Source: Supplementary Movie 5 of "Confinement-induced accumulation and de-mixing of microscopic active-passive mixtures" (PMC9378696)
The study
The authors mix swimming unicellular microalgae (Chlamydomonas reinhardtii) with passive polystyrene beads in thin, quasi-2D microfluidic chips, and study how the beads move and where they are found under confinement.

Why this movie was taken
It is the control for a companion movie that has beads and algae together. Here there are only beads and no microalgae. The chamber is circular, about 200 µm in radius, with narrow side channels (190 µm long, 7-8 µm wide) radiating from it; beads are about 6 µm in diameter, so a bead can fit in a side channel. The two much wider channels at upper left and lower right are not described in the text. Transmitted light, greyscale, single panel, no fluorescent marker; small dark rings are beads. Stated recording rate 0.25 frames per second (one every 4 s), 0.55 µm per pixel in the original 964-pixel frames. No clock is printed; many frames in the file are repeats, so elapsed time is uncertain.

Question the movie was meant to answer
Without algae, how do the beads move, and does their number in the chamber and side channels change over time?

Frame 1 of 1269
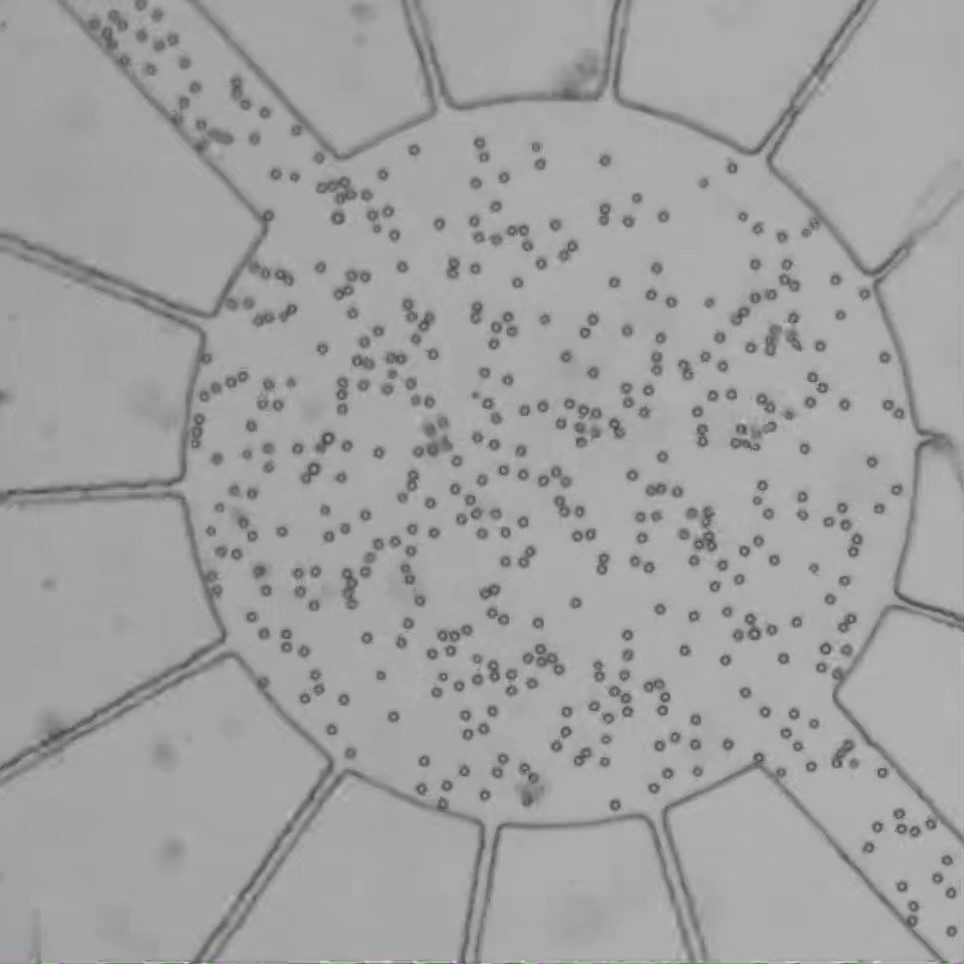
This is a living system with its living part removed. In the companion experiment, Chlamydomonas cells, each roughly 10 µm across, swim by beating two flagella in a breaststroke. Work on similar suspensions shows that such swimmers displace nearby particles through the flows they drive, and by colliding with or briefly carrying them. Here no algal cells are recognisable among the beads, so nothing is burning chemical energy to stir the fluid.

The polystyrene beads should therefore move only by thermal agitation, plus any residual flow or drift. For a 6 µm bead in water, the diffusion coefficient is at most about 0.07 µm² per second, or roughly a micrometre in 4 s, and less near the floor and ceiling. Crossing the chamber that way would take many days. The control asks whether this weak motion alone can change how many beads occupy the chamber and side channels.

At the start, several hundred beads are spread across the whole chamber, mostly singly, with some pairs and small groups, and no strong build-up along the wall. Beads also occupy both wide channels, while the narrow side channels look essentially empty. One frame cannot show whether the beads are moving, or whether any are stuck to the surfaces.

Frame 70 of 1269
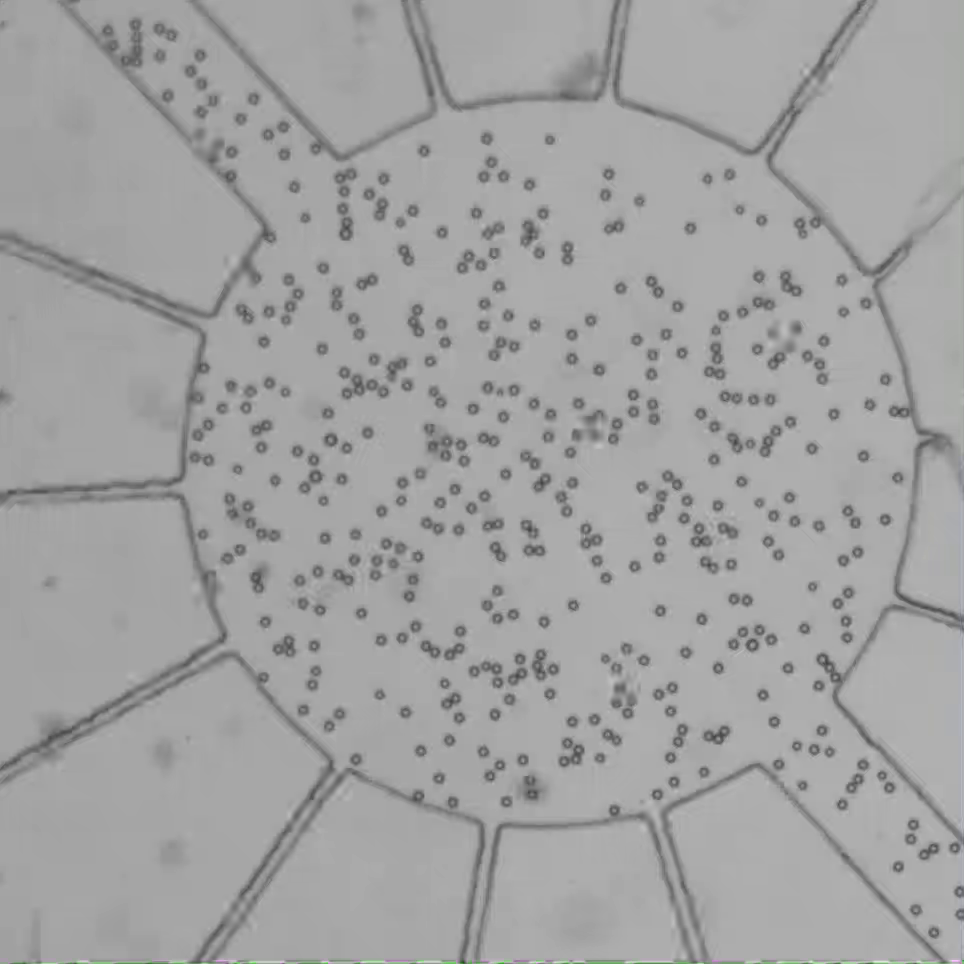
The beads now show themselves to be free, passive particles: most in the chamber have wandered by about 6 µm, a bead diameter, with neighbours often shifting in different directions. If every frame were 4 s apart, about 4.6 minutes would have passed, in which free diffusion would carry a 6 µm bead about 9 µm on average (root mean square), less near the floor or ceiling. No push from swimmers is needed. Two beads in the left half of the chamber have not moved measurably and are probably stuck to the floor or ceiling, but such sticking is rare.

The wide channels add a clear bias. Beads in the upper-left channel have moved about 16 µm toward the chamber, and those in the lower-right channel about 16 µm outward, more than twice the typical wandering and all the same way. This probably reflects a slow residual flow between the wide channels, which would weaken as it spreads across the broader chamber; the beads there shifted toward the outlet by only about 3 µm on average.

The chamber's bead population remains similar and spread out, and the narrow side channels still look empty. Smudged groups that come and go look like compression, not algae or growing aggregates.

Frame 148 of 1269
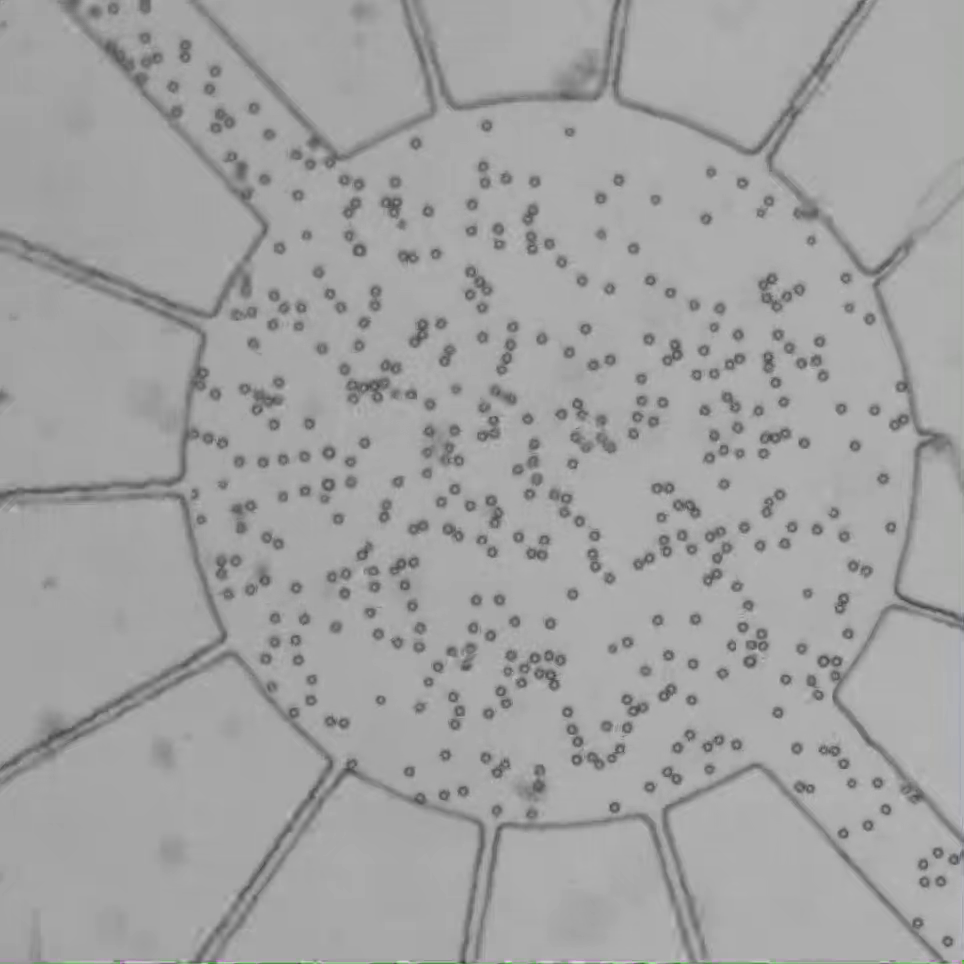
The beads in the chamber keep rearranging without going anywhere in particular, as expected of a suspension with no swimmers to stir it. Most have shifted by roughly one to two bead diameters, and a short row in the right half of the chamber has loosened while other beads have come together by chance into loose strings and clusters. Such gatherings probably reflect random encounters rather than adhesion. If each frame is 4 s, this interval is about 5 minutes, when free thermal motion would move a bead about 9 µm on average at most.

The drift between the wide channels runs into and out of the chamber in the same sense as before and stands well clear of this wandering: beads moved about 15 µm inward in the upper-left channel and 17 µm outward in the lower-right one, against about 6 µm in mixed directions in the chamber.

The narrow side channels remain empty, although beads now lie close to a few mouths, including one at the bottom of the chamber and the one on the left. With only 1–2 µm of clearance for its centre, a slowly diffusing bead probably seldom lines up to enter. The chamber's population looks broadly unchanged.

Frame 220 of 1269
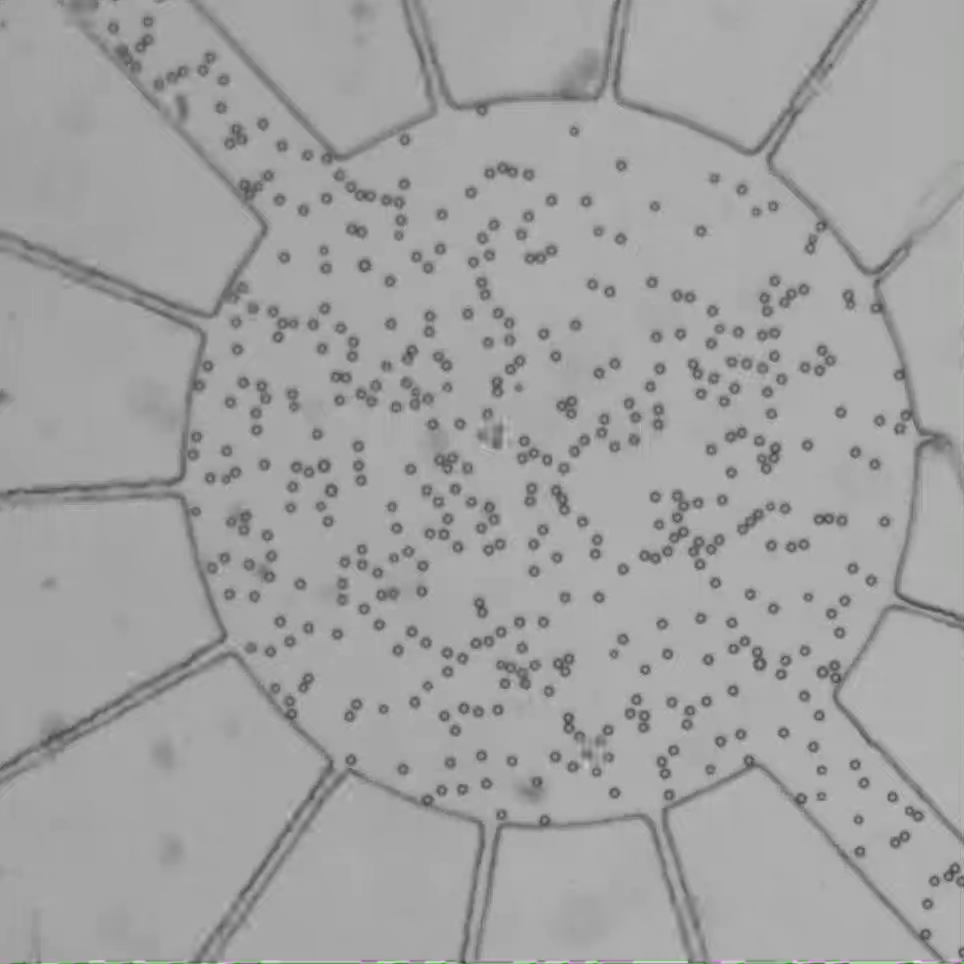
The beads remain a passive suspension, and their encounters now look clearly reversible. In the right half of the chamber, several beads drew into an almost straight string that had already opened into shorter pieces by the end of the interval. Strong sticking would have kept it together, so this supports chance encounters, although weak, short-lived attraction is not excluded.

A bead has also paid a brief visit to a narrow channel. The one beside the left-hand mouth slipped to its opening early in the interval, lay there as a blurred dark patch for some 30 frames (up to about 2 minutes), and reappeared beside the opposite corner. It came and went within thermal range, so lining up with a mouth is possible but did not lead to entry. The narrow side channels are empty at the end of the interval, and beads near the lower mouths have moved only slightly.

Beads in the upper-left channel have again moved roughly 10 µm toward the chamber, and those in the lower-right channel a similar distance or slightly more outward. Thermal steps would scatter in all directions, so this shared heading suggests a slow residual flow, probably from a small pressure imbalance. Inflow and outflow appear roughly balanced, leaving the chamber population without an obvious change.

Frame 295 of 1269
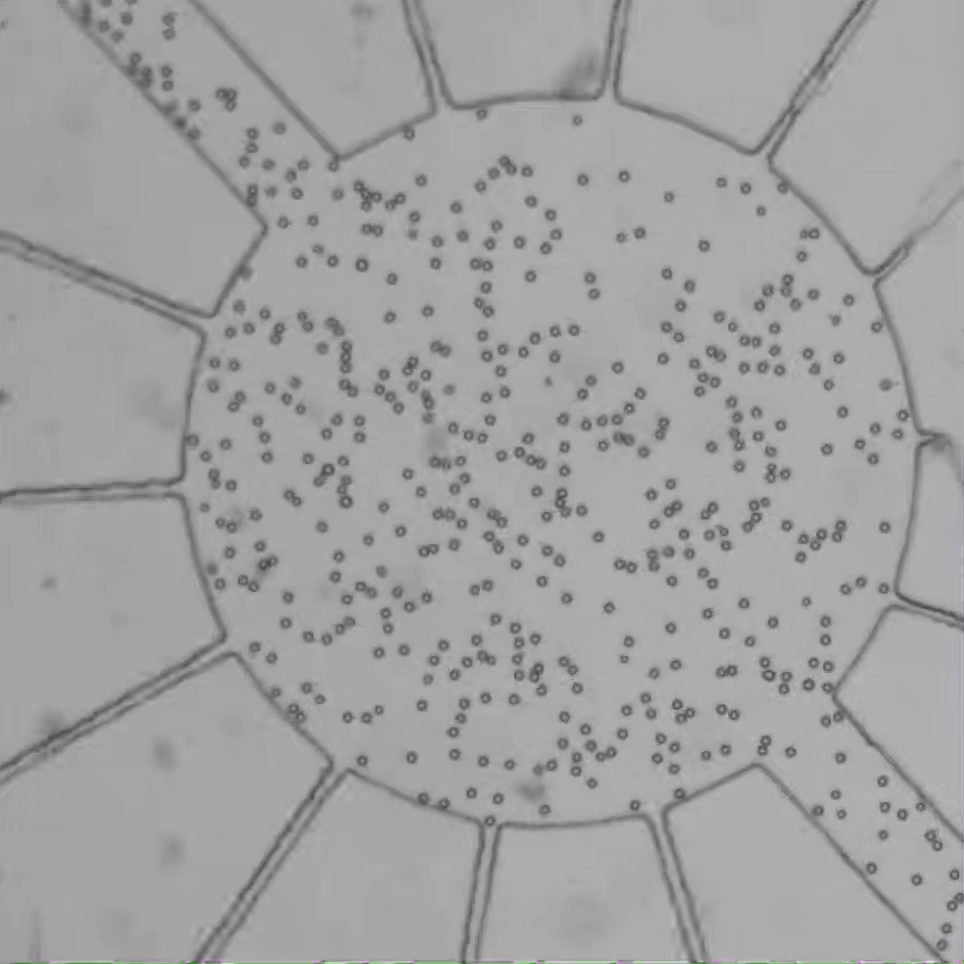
A bead has reached the threshold of a narrow side channel: one that lay beside the lowest mouth has moved about 7 µm along the chamber wall and now sits in the opening. A shift that small is within thermal range, so no push is needed to bring a bead there. It has not clearly entered, and the side channels otherwise remain empty. Whether it goes in or wanders off will test my suggestion that poor alignment, rather than a blockage, limits entry.

The slow flow between the wide channels persists. Nearly all the traceable beads in the lower-right channel moved outward together, typically by about 14–17 µm, and many in the upper-left channel moved roughly 10 µm inward. Across the broad chamber, beads took smaller steps in mixed directions, as expected where flow spreads out and thermal motion dominates. The diagonal row there regrouped while a vertical one formed nearby, and the chamber population shows no obvious change.

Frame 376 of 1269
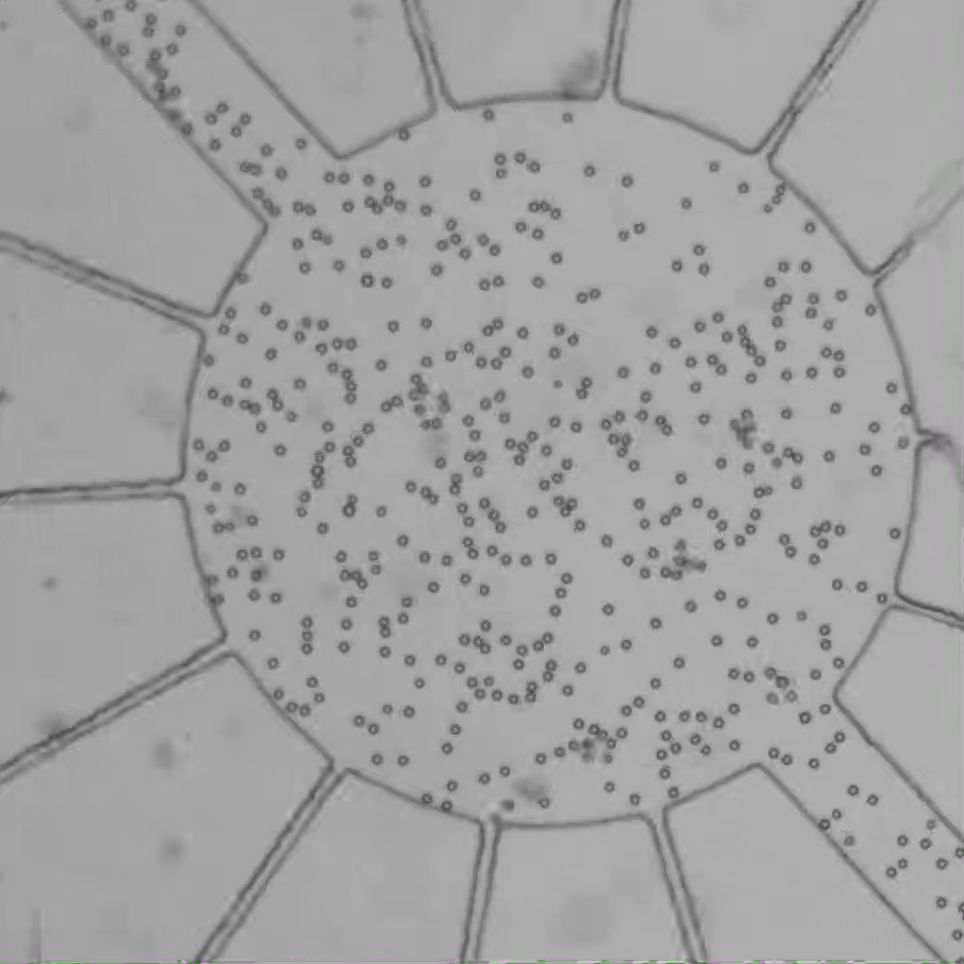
The suspension still has only two weak drivers, thermal agitation and a slow through-flow, and neither has put a bead clearly inside a narrow side channel. The bead at the threshold of the lowest channel is no longer distinct; a smudge at one corner of that mouth suggests it is still loitering there, shifted sideways rather than inward. A second bead lies just inside the chamber beside the mouth, and none is visible farther down. Reaching a mouth is therefore not enough: a passive bead has nothing to push it inward and can wander sideways or out as easily as in.

The beads in the wide channels have moved by about 10 µm, mostly within 4–16 µm, inward in the upper-left one and outward in the lower-right one. At 4 s per frame, that is around 0.03 µm per second, somewhat slower than at the start. *Chlamydomonas* swims about a thousand times faster or more, at roughly 40–80 µm per second in comparable bead suspensions (PMC4992151). The chamber beads have reshuffled locally, with no obvious change in number; dark clumps among them are probably compression smears, not aggregates.

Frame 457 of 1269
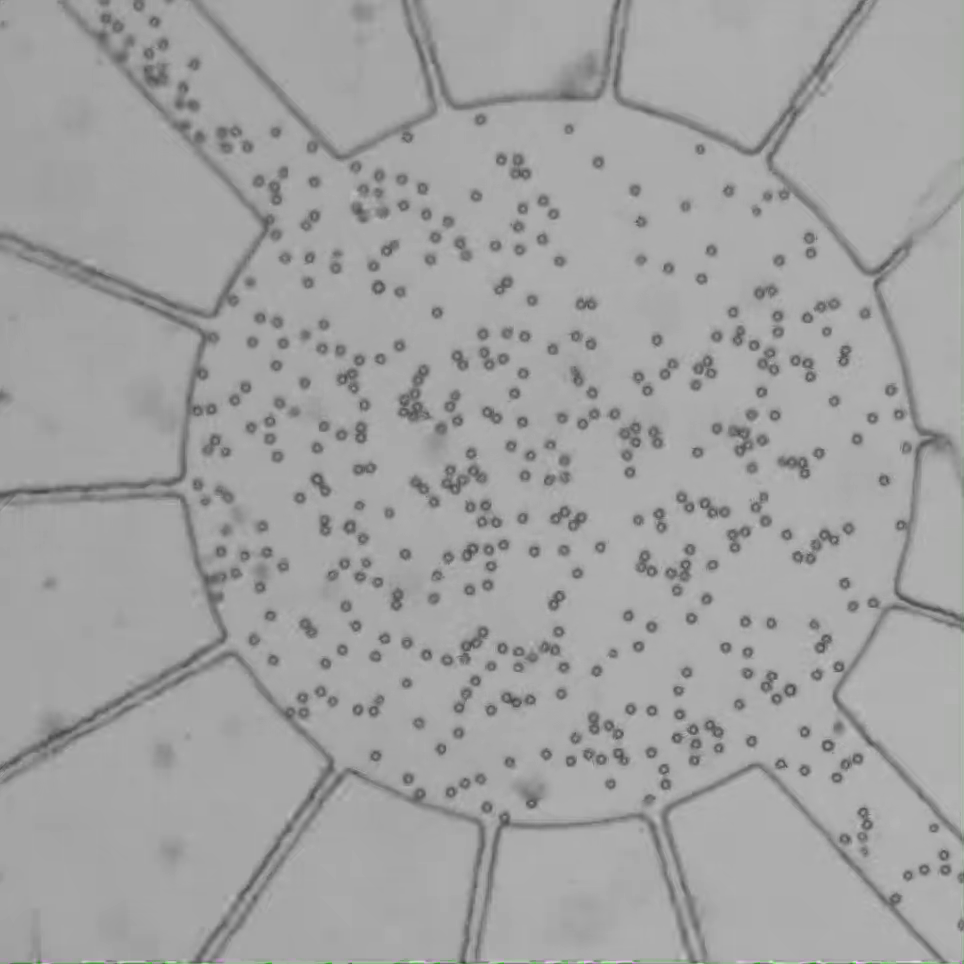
The beads still have no driver strong enough to fill the narrow side channels. Two beads now lie at the lowest mouth, one on a corner and one just above the opening, yet neither is clearly inside and the side channels remain empty. This supports poor alignment and the lack of an inward push as the limit, though so few visits cannot exclude a subtle obstruction or negligible flow there.

Beads in the upper-left channel moved typically about 10 µm toward the chamber, while others passed from the chamber into the lower-right channel and outward. At 4 s per frame, this slow flow has acted for up to about 30 minutes, probably long enough to replace many beads in the wide channels. The chamber's apparently steady number may therefore reflect balanced supply and loss rather than a fixed set of beads.

Within the chamber, a curved string in the lower half has broken up, and a dark clump right of centre has resolved into separate, closely spaced beads, again favouring reversible encounters over firm aggregation.

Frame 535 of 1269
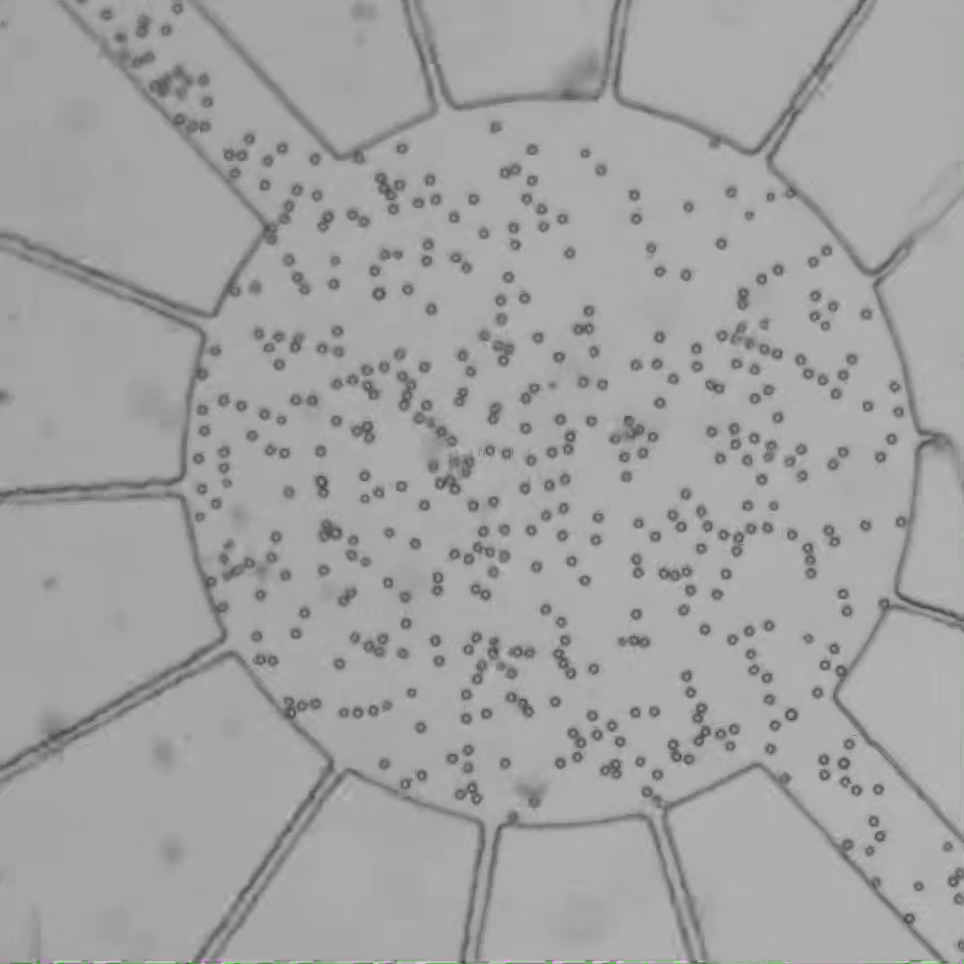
Thermal motion is bringing beads to the narrow channels and taking them away again, with no sign of net uptake. The two beads that flanked the lowest mouth have separated: one has slipped about 5 µm farther along the wall, the other seems to have moved back into the chamber, and the channel is still empty. Meanwhile a bead near the mouth just above the lower-right wide channel has moved about 6 µm and now sits at that opening, also without clearly entering. Repeated visits at different mouths make a defect in one channel a less likely explanation and favour the lack of any sustained inward push.

The through-flow continues, with beads moving roughly 10–15 µm toward the chamber in the upper-left channel and outward by a similar amount in the lower-right one.

Inside the chamber, a short row near the right side has dispersed while a loose row of four has formed near the lower-left wall. Bead number shows no obvious change.

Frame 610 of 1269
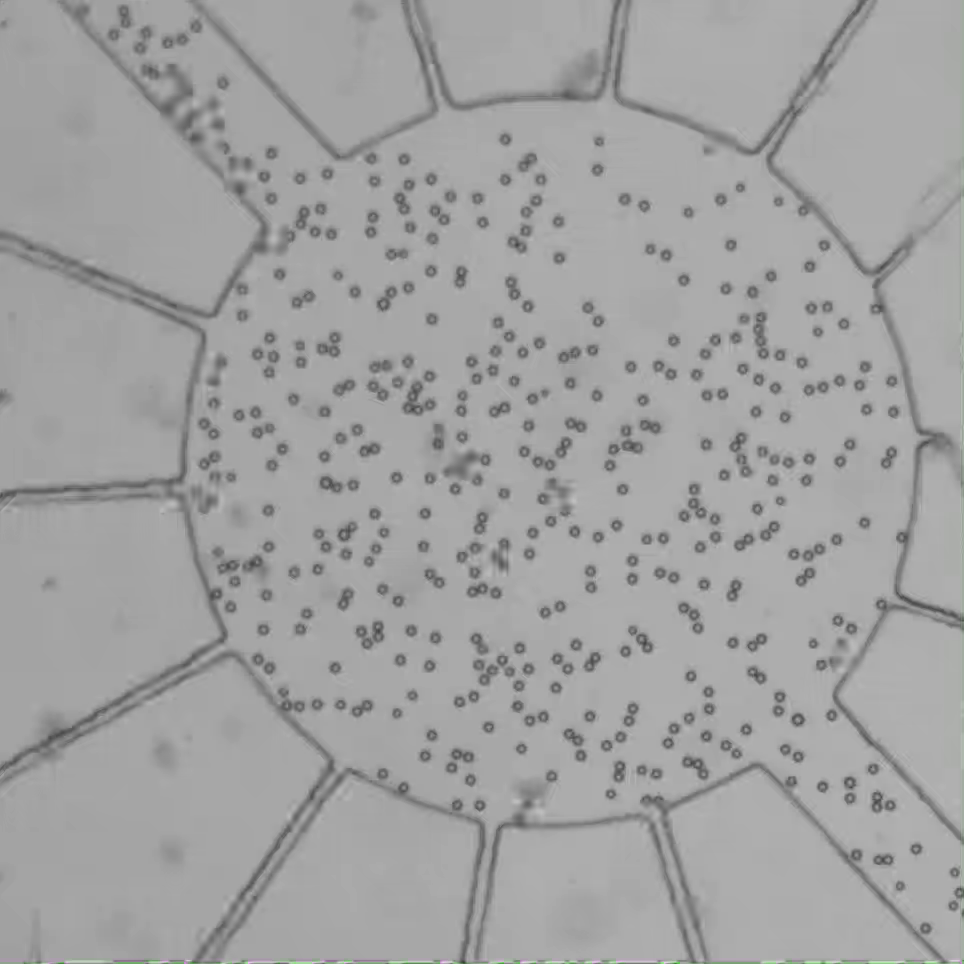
The through-flow now shows how it is organised, which helps identify it. In the lower-right channel, a recognisable group of beads away from the walls has moved outward by about 18-25 µm with its arrangement largely kept, whereas a few along the nearer wall have advanced only about 5-10 µm. Fluid pushed by a small pressure difference is slowest at walls, so this fits the residual flow I suggested, although wall drag on the beads themselves would add to the contrast. Beads in the upper-left channel again moved toward the chamber.

That flow seems to bypass the narrow side channels, which remain empty. The bead at the mouth just above the lower-right wide channel lies within about 2 µm of its earlier place, and two beads sit side by side at one bottom mouth. Even waiting at an opening does not lead to entry, though weak wall adhesion could be holding the first bead. Elsewhere, chamber beads have reshuffled without an obvious change in number.

